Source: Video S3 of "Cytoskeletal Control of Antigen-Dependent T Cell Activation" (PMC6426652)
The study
The authors use Jurkat T cells expressing one defined T cell receptor (1G4). They let the cells settle on surfaces coated with molecules that engage this receptor, then measure forces and actin behaviour at the contact, called the immune synapse.

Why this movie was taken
It shows actin at high resolution across the contact area, alongside optical flow measurements of actin motion. One 1G4-TCR Jurkat cell expresses Lifeact-citrine, which labels filamentous actin (the caption says green; the frames are shown in grey, brighter meaning more label). The caption says the coverslip carries HLA-9V, a peptide-MHC that binds the receptor; the methods instead mention a lipid bilayer with anti-CD3 for this microscope, so the surface is not fully certain. No drug is mentioned. Imaging is eTIRF-SIM, which sees only the thin layer near the surface. The paper calls the outer edge zone the lamellipodium and the zone inside it the lamellum. Single panel, 1 s between frames, printed clock 2 to 34 s, scale bar 5 µm.

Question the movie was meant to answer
How is actin organised across the contact, and how, if at all, does it move in different regions?

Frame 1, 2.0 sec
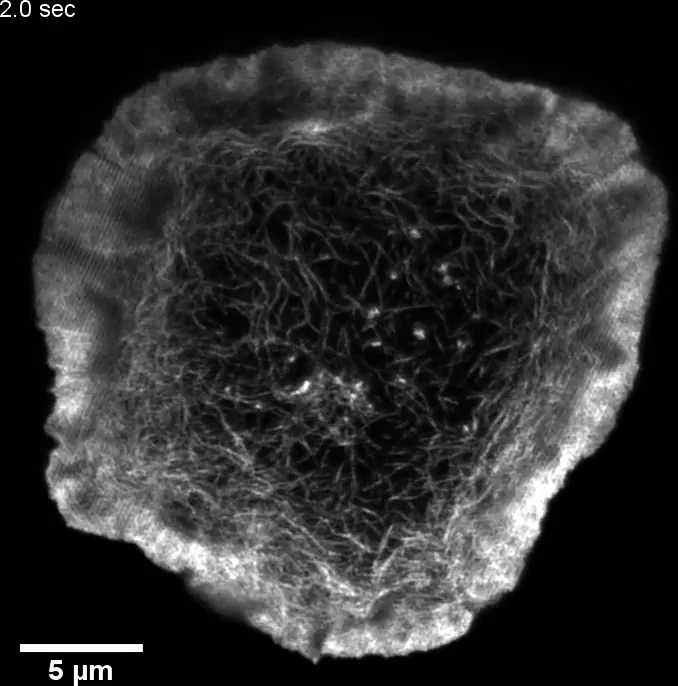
This Jurkat T cell has already flattened against the stimulating surface into a synapse about 25 µm wide, and its filamentous actin is sorted into concentric zones. In T cells generally, receptor engagement activates WAVE and Arp2/3, which nucleate branched actin at the rim. Polymerisation there pushes the membrane outward and drives the network back inward as retrograde flow. Further in, formin-built filaments and myosin II typically form contractile arcs, and together these flows can carry receptor clusters toward the centre and exert force on their ligands.

Here Lifeact marks a dense rim 2 to 4 µm wide, the lamellipodium, whose filaments are packed too tightly to resolve. It is densest along the lower flanks, so assembly is probably uneven around the cell. Dim patches within it may be ruffles lifted out of the thin imaged layer rather than actin-poor areas. Inside it, in the lamellum, filaments bend into bundles running roughly parallel to the edge, clearest in the close-up, as expected of arcs. The centre keeps a sparse mesh of single filaments or thin bundles, with compact actin foci whose identity is open: possibly endocytic sites or small protrusions.

One frame cannot show flow; the coming seconds test whether these zones move differently.

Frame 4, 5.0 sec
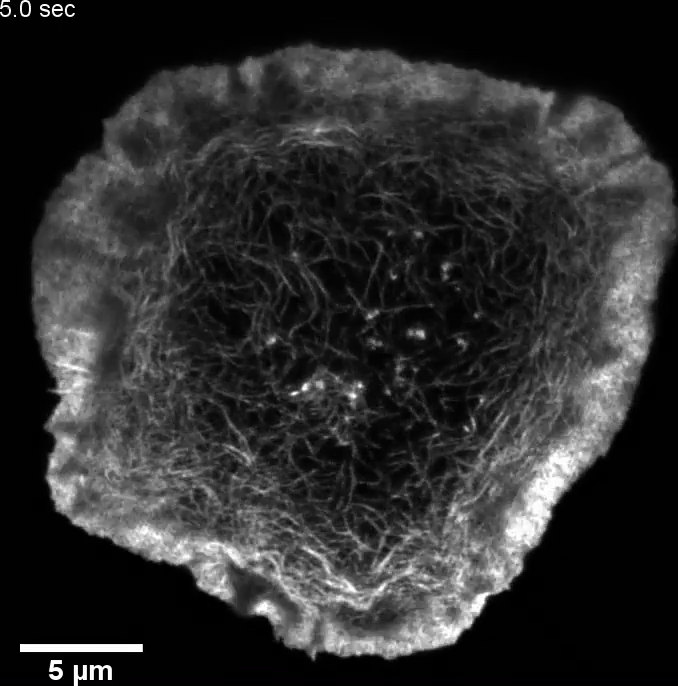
The cell is driving its actin network inward while it remodels the margin. Fine texture in the lamellipodium streams toward the centre at about 0.15 µm/s, slowing to about 0.03 µm/s in the lamellum and nearly stopping in the centre. The edge holds or advances by up to 0.4 µm meanwhile, so new filaments are probably added at the rim, by Arp2/3 as in other T cells, about as fast as older ones are pushed back.

At the lower left, a faint sheet overhanging the bundled network becomes an actin-rich rim around a dark pocket. Probably a ruffle's tip has touched down and entered the thin imaged layer, with the membrane behind it still arched. This supports reading some dim patches as lifted membrane. Clefts also deepen along the upper margin.

Next to the bottom lamellipodium, loose filaments draw together into a more continuous V-shaped bundle, whose vertex moves inward by about 0.2 µm. Crosslinking or myosin II could gather it, but neither is labelled. Central foci stay put while some change shape or appear, which points to local turnover there.

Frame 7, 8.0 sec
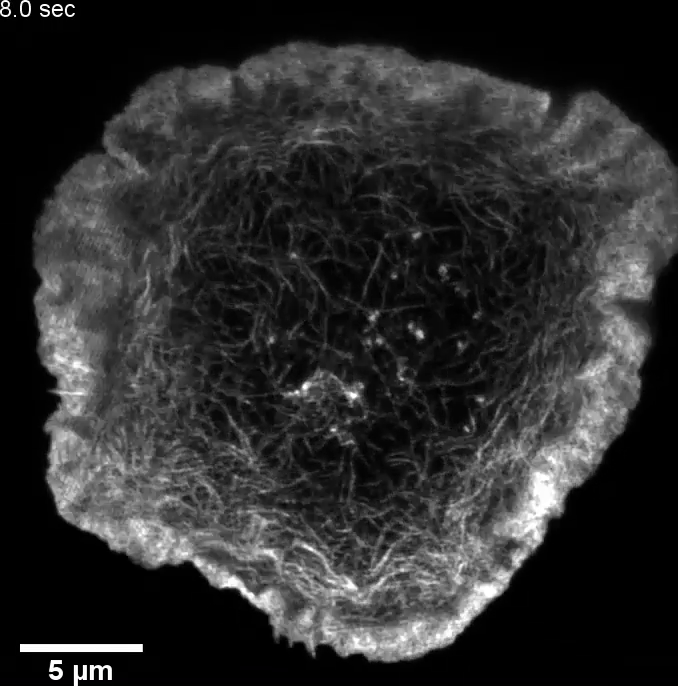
The cell is reshaping its lamellipodium locally while actin keeps flowing in beneath it. On the right flank, a nearly smooth margin buckles and then opens into a cleft within about two seconds, and the upper-left cleft cuts deeper. Protrusion is probably failing there while neighbouring sectors hold, through membrane lifting, lost adhesion or slower Arp2/3 assembly that no longer balances retrograde flow; Lifeact cannot separate these.

At the lower left, the earlier dark pocket spreads along the margin while the outer sheet narrows to a thin, actin-dense rim that draws inward by about 0.6 µm. A ruffle folding back and travelling sideways would explain this better than a tip simply touching down, though lamellipodial retraction is also possible. Short spikes now project from the nearby bottom edge, perhaps filopodia or retraction fibres.

Just inside, the V-shaped bundle drifts inward by another 0.1-0.2 µm, about as slowly as before, so the nearby edge retreat has not visibly sped it up. In the centre, separate foci merge into a more continuous arc-like patch in place, favouring local assembly and turnover over inward transport.

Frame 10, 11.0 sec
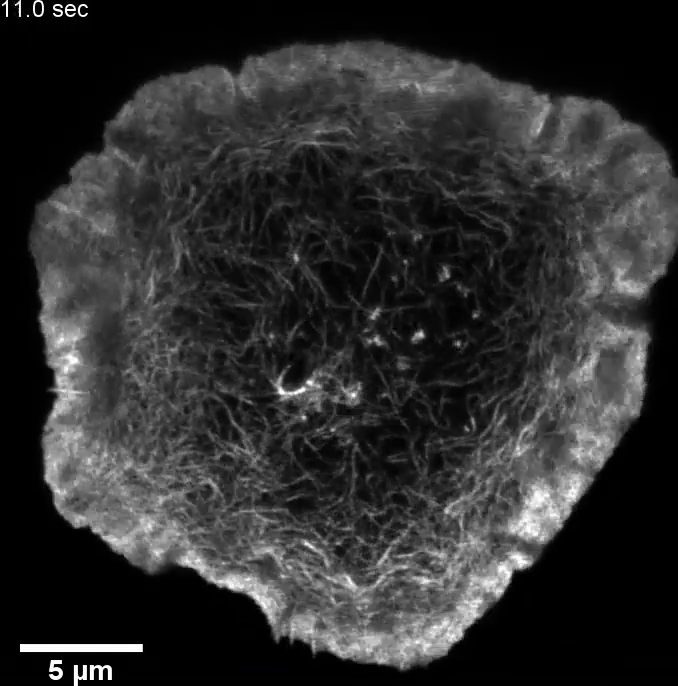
The cell is building an actin cuff around a small clearing that was already present in the central mesh. The arc-like patch brightens and curls over these three seconds into an open-sided cup around a dark oval roughly 1 µm across. Actin may be assembling around a membrane invagination or an organelle pressed against the synapse, or the membrane may be lifting there; without a membrane label, these remain guesses. Nearby foci keep their places, so this is local remodelling.

At the margin, clefts open and close independently. The right-flank cleft widens and extends inward as a dim band, and a new gap crosses the lower-right lamellipodium. Meanwhile the upper-right notch begins to be bridged at its outer edge, and the lower-left pocket largely refills, consistent with a ruffle settling back or with new assembly. The bottom edge advances by 0.1-0.4 µm even though lamellipodial actin streams inward at about 0.14 µm/s, so assembly there must exceed simple replacement of what flows away, unless settling membrane adds to the contact. The V-shaped bundle loses continuity and its vertex creeps only about 0.1 µm inward.

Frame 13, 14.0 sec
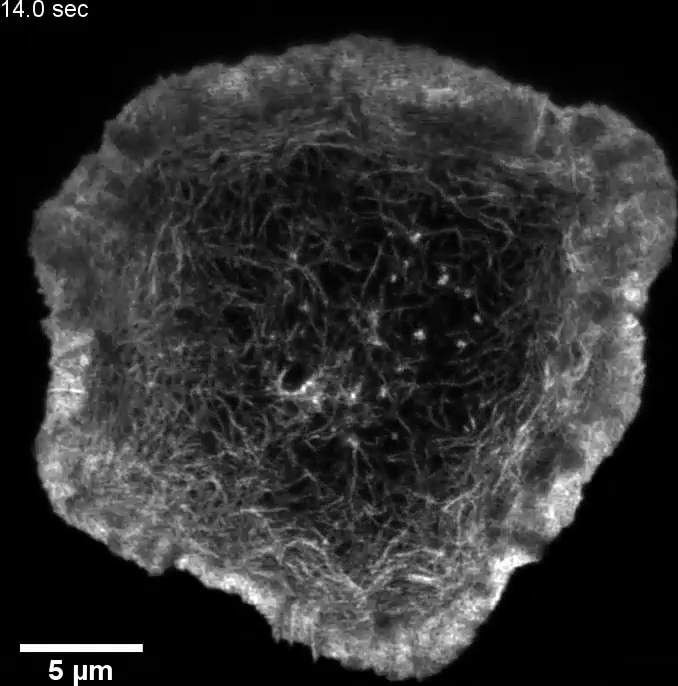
The cell is repairing its lamellipodium from the outside in. On the right flank, dense actin on both sides of the cleft meets at the outer edge and restores the margin, while a dim region persists inward. New Arp2/3-driven assembly at the edge would give this order, because retrograde flow, still about 0.14 µm/s in the rim, carries the older gap inward as fresh network forms outside it; re-attachment of lifted membrane could help. The upper-left cleft also closes, and edges at the top, bottom and lower left advance roughly 0.2-0.4 µm.

On the lower-right flank, an actin-dense sector bulges outward as the dim pocket beside it enlarges toward the lamellum, perhaps through membrane lifting or local disassembly. Just inside the right flank, a curved bundle becomes distinct at the lamellipodium-lamellum border, and the upper arcs look more continuous. Inward-moving texture slows as it reaches this border, which fits lamellipodial actin feeding the lamellum, with some filaments probably realigned into arcs.

In the centre, the cuff stops brightening but persists around its clearing, while foci stay in place.

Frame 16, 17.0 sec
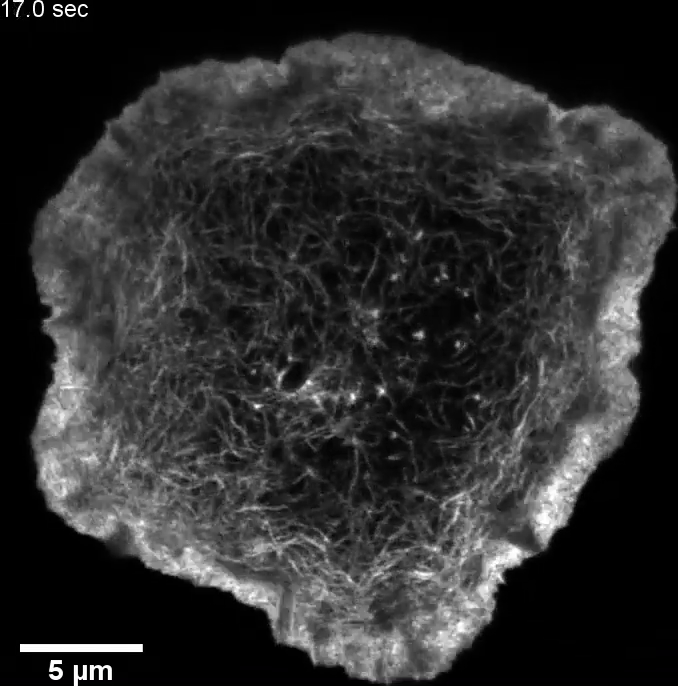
The cell is consolidating its right-hand lamellipodium into a continuous, actin-dense band, while a dim corridor increasingly separates it from the lamellum. Over three seconds, separate patches along the right and lower-right flanks join into a rim about 1.5-2 µm wide with a sharp inner border. Arp2/3-driven assembly probably fills the rim. The corridor dims across much of its depth almost at once instead of sweeping in with the flow, so membrane arching off the surface is a likely contributor, alongside filament disassembly. The repaired cleft site is now densely filled, yet a new notch forms roughly 2 µm further along the same flank and another opens in the upper margin. The wedge-shaped gap at the lower right persists, so healing is local.

Just inside the corridor, the curved lamellar bundle moves inward by about 0.15 µm, and the V-shaped bundle by a similar amount, while rim texture moves about three times as fast. The lamellipodium and lamellum therefore move as two flow zones. In the centre, the clearing persists and foci dim or brighten in place, consistent with local turnover where flow has nearly stopped.

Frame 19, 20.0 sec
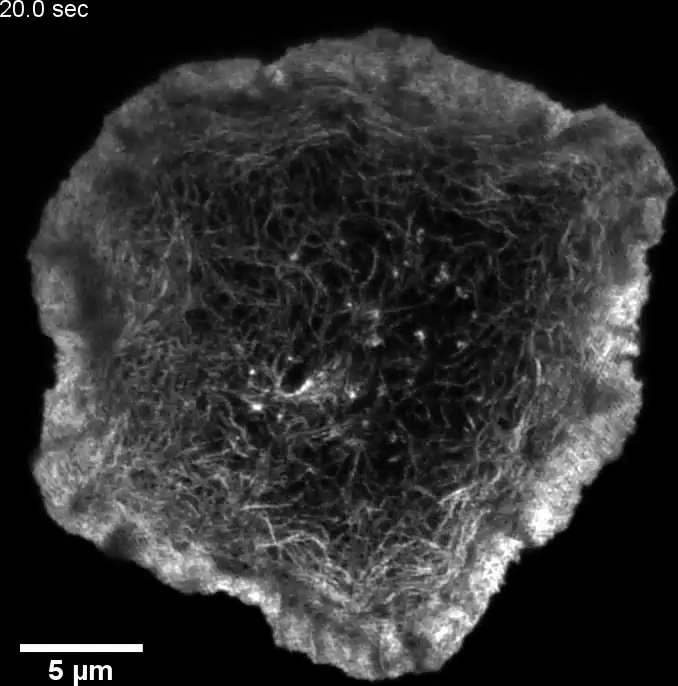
The cell is broadening its lower-right lamellipodium inward instead of pushing the edge out. Over three seconds the dense rim widens by roughly 0.4 µm, its sharp inner border frays, and mesh fills much of the dim corridor, while the outer margin holds or slightly retracts. The border advances at 0.1-0.15 µm/s, matching the inward streaming of the rim's texture, so retrograde flow of newly assembled actin probably accounts for most of this. Membrane height changes still play a part: the dim pocket further up this flank becomes a wedge reaching almost to the edge, expanding outward against the flow. Another corridor deepens on the left flank.

The curved lamellar bundle beside the widening rim moves inward by about 0.15 µm, and the V-shaped bundle's vertex by a similar distance. Both creep at about 0.05 µm/s, well below the rim, as expected if the network decelerates across the border through adhesion, compaction or disassembly.

Centrally, the cuff persists around its clearing with little change in brightness, and most neighbouring foci stay in place.

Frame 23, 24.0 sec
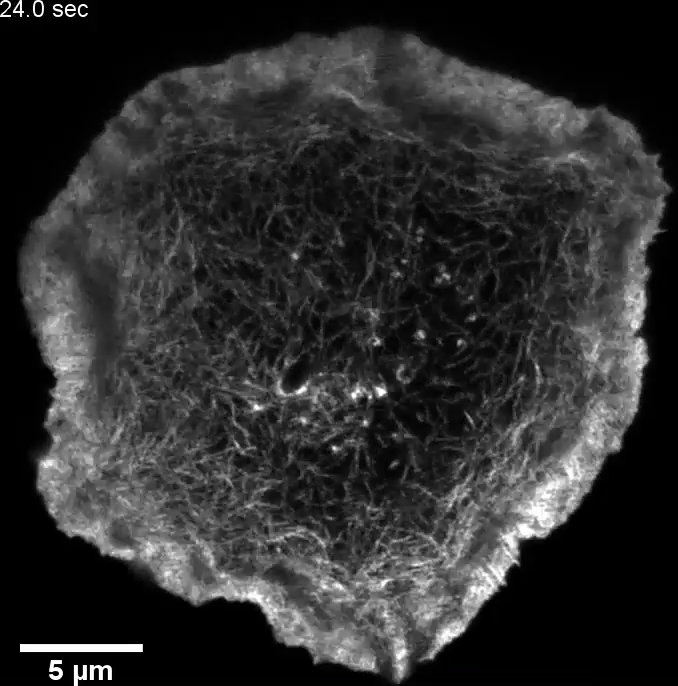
The cell's lamellipodium keeps cycling locally instead of broadening steadily. At the lower right, mesh stays in the corridor until about 22 s, then the corridor reopens and lengthens parallel to the edge as the margin largely holds. Actin texture in the rim still streams inward at about 0.15 µm/s, so the flow has not reversed; filaments are probably being disassembled there or lifted out of the imaged layer with the membrane. The right-flank notches close from the outside. The left edge advances about 0.3-0.5 µm with its corridor still behind it, as if a ruffle were extending or assembly were outpacing retrograde flow. Fine ribs perpendicular to the lower-right edge suggest small filament bundles or folds, while dark clefts split the bottom tip around a narrow actin-rich spike.

In the lamellum, the bundle near the V loses definition as its texture continues inward by roughly 0.2 µm, so bundles turn over while the network carries them slowly. Centrally, the cuff persists, and from about 23 s foci brighten beside it and a small, faint ring forms nearby. These may be local assembly at membrane sites; other foci remain in place.

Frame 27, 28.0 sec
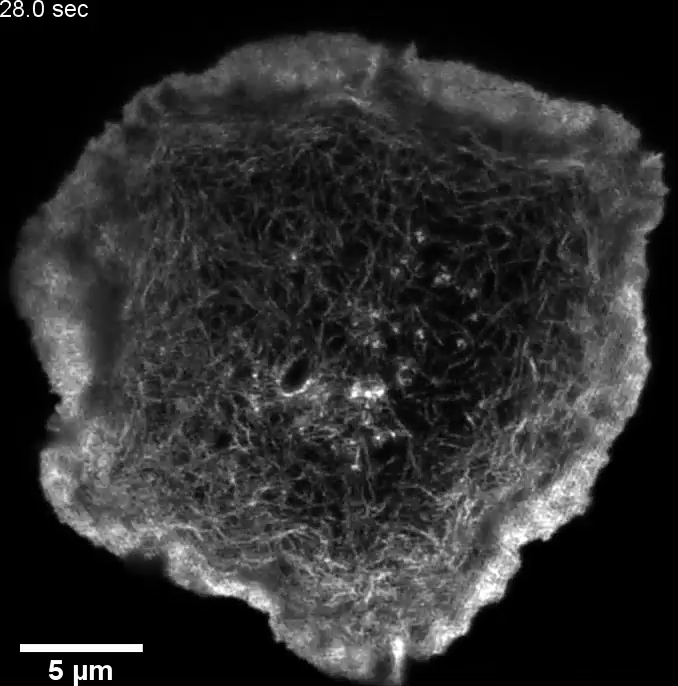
The cell is extending part of its lower edge while the network behind continues inward. Dense mesh largely fills the clefts beside the bottom spike by about 26 s, and the adjoining margin advances roughly 0.3-0.5 µm, probably through renewed Arp2/3-driven assembly, perhaps with membrane settling. The corridor at the lower right deepens until about 27 s, and the dim pocket further up the flank spreads outward, against the flow. This again suggests travelling membrane folds.

Elsewhere the margin splits into sectors: a left-flank cleft cuts in below an advancing ruffle, a lower-left notch opens, and the margin beside a new notch at the upper right draws back by about 0.5 µm. Lamellipodial flow is also slower, about 0.11 µm/s against 0.15 µm/s earlier, perhaps because assembly weakens or adhesion grips more.

In the lamellum, the V blurs into mesh that still moves inward, and the curved right-hand bundle shifts by about 0.1 µm. Further inside, a short filament stays in place. The cuff persists, neighbouring foci merge into a compact bar without relocating, and new foci appear below, so central actin still looks locally assembled.

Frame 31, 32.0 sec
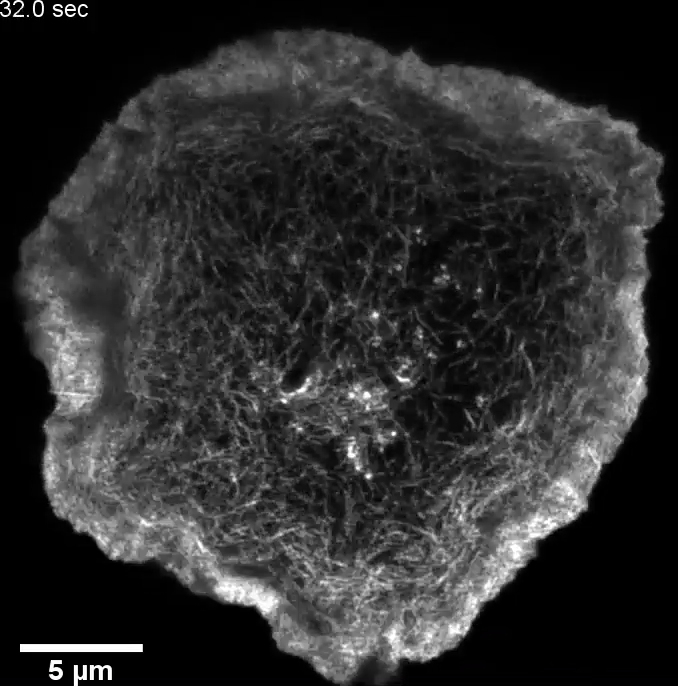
The cell is mending its left and lower-left margin while opening new gaps elsewhere, so lamellipodial clefts here last only seconds. The left-flank cleft narrows to an enclosed dim pocket, then fills by 32 s, again from the outside in, as expected where edge assembly resumes and flow carries the gap inward. The neighbouring lower-left notch also fills. Edge-parallel bundles sharpen within that rim from about 31 s, perhaps early filament alignment into arcs. Conversely, a dim wedge reaches from the left corridor toward the edge, and the bottom spike fades into a wider, hazy cleft, probably lifting from the surface or disassembling.

Lamellipodial actin streams inward at about 0.11 µm/s, while lamellar flow is only about 0.02 µm/s; the curved right-hand bundle advances another 0.1 µm. The two zones thus keep their difference in speed as both run slower than at the start.

Centrally, the bar of foci loosens into scattered points, the group below grows into an elongated cluster, and the small ring becomes a bright arc. The cuff's clearing keeps its size. Foci stay in place as their brightness changes, so the centre is being rearranged locally.

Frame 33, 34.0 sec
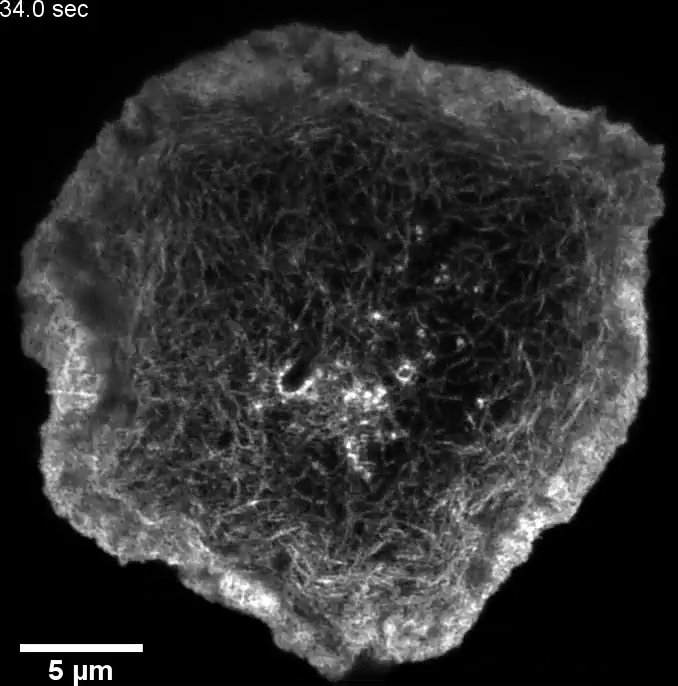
The cell is closing actin around two small central structures without moving them. The bright arc becomes a complete ring under 1 µm wide, and the cuff brightens and extends from one side into a U around its clearing, which keeps its size. Local assembly around membrane invaginations or pressed-in organelles is plausible, but neither membrane nor cargo is labelled. The foci between them change brightness in place.

At the upper margin, the edge advances by up to 0.3 µm while the dim corridor behind it fills with fine filaments parallel to the rim. Lamellipodial actin may be aligning into arcs, or the membrane may be settling. Elsewhere, a dim pocket opens behind the lower-right rim and the bottom cleft persists.

Retrograde flow continues at about 0.12 µm/s in the lamellipodium and 0.02 µm/s in the lamellum, where right-hand bundles fray as they creep inward. Across the movie, then, the network moves fast at the rim, slowly in the lamellum and hardly at all in the centre, where actin turns over in place.

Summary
T cells in general build a synapse by assembling Arp2/3-branched actin at the rim, which pushes the edge out and flows inward, while formin-built, myosin-bound arcs further in contract [PMC5560663, PMC6624021]. From 2 s this Jurkat cell, already spread, shows matching zones in Lifeact: a dense lamellipodium, a lamellum of edge-parallel bundles and a sparse central mesh with foci. Throughout, the network flows inward: fast in the lamellipodium, slowly in the lamellum and hardly at all in the centre. On top of this the lamellipodium remodels locally. A right-flank cleft opens by 8-11 s and closes by 14-17 s, and a corridor behind the lower-right rim deepens, fills with inflowing mesh and reopens (17-24 s), probably partly through membrane lifting or disassembly. The edge holds despite the flow and the contact grows by only about 3%, so assembly roughly balances inward flow. In the lamellum, the V-shaped bundle's vertex creeps inward by about 0.8 µm by 20 s, then blurs into mesh by 28 s; a curved right-hand bundle moves about 0.5 µm (17-32 s). Centrally, many foci hold position as actin forms a cuff (11 s), a cluster of foci (28-34 s) and a small ring (34 s), so local turnover seems to dominate.

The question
The movie answers this clearly. Dense rim, edge-parallel bundles and central mesh are visible at 2 s and still at 34 s, and each moves differently. Median inward speed is about 0.15 µm/s in the outer 2 µm, falls steeply 2-3 µm from the edge, is about 0.03 µm/s across the lamellum and under 0.01 µm/s in the centre, around the whole cell. Central foci move 0.2 µm or less in 32 s, so the stage is not drifting. Rim flow is slower after about 24 s (0.11 µm/s). Earlier Jurkat work likewise found a fall from about 0.1 µm/s at the edge to near zero at the central actin-poor zone, with lamellar flow near 0.036 µm/s [PMC4956410]. In a companion movie of this paper, inward streaks vanish after the actin stabiliser jasplakinolide, as expected if flow needs filament turnover. Edge assembly probably drives rim flow and myosin may help in the lamellum, but this movie labels neither. Membrane height changes can still distort brightness, so flow is safer to read from moving texture than from dim patches.

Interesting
1. A persistent actin cuff (11-34 s) surrounds a clearing already present at 2 s, and a later ring (faint from 24 s, complete by 34 s) forms nearby. They could mark endocytic or secretory sites, or organelles pressed against the synapse. I am confident of the structures, not their identity. Imaging membrane, clathrin or dynamin, and lysosome markers alongside Lifeact would test this.

2. Lamellipodial clefts often close from the outer edge inward within seconds (14, 24 and 32 s). Renewed edge assembly combined with retrograde flow would carry the gap inward, while bridging of a membrane fold could look similar. I am moderately sure of the pattern, less of its cause. A membrane label with variable-angle TIRF would show lifting, and acute Arp2/3 inhibition would test whether closure needs assembly.

3. Central actin becomes brighter as foci grow more numerous, by roughly half between 2 and 34 s, while rim signal falls by about a tenth. Flow has almost stopped there, so foci are not visibly delivered from outside; local nucleation is possible, as is membrane moving closer to the surface. I am fairly sure of the increase in this one cell. Imaging WASP and Arp2/3 with TCR clusters, on activating and non-activating surfaces, would test whether signalling drives it.

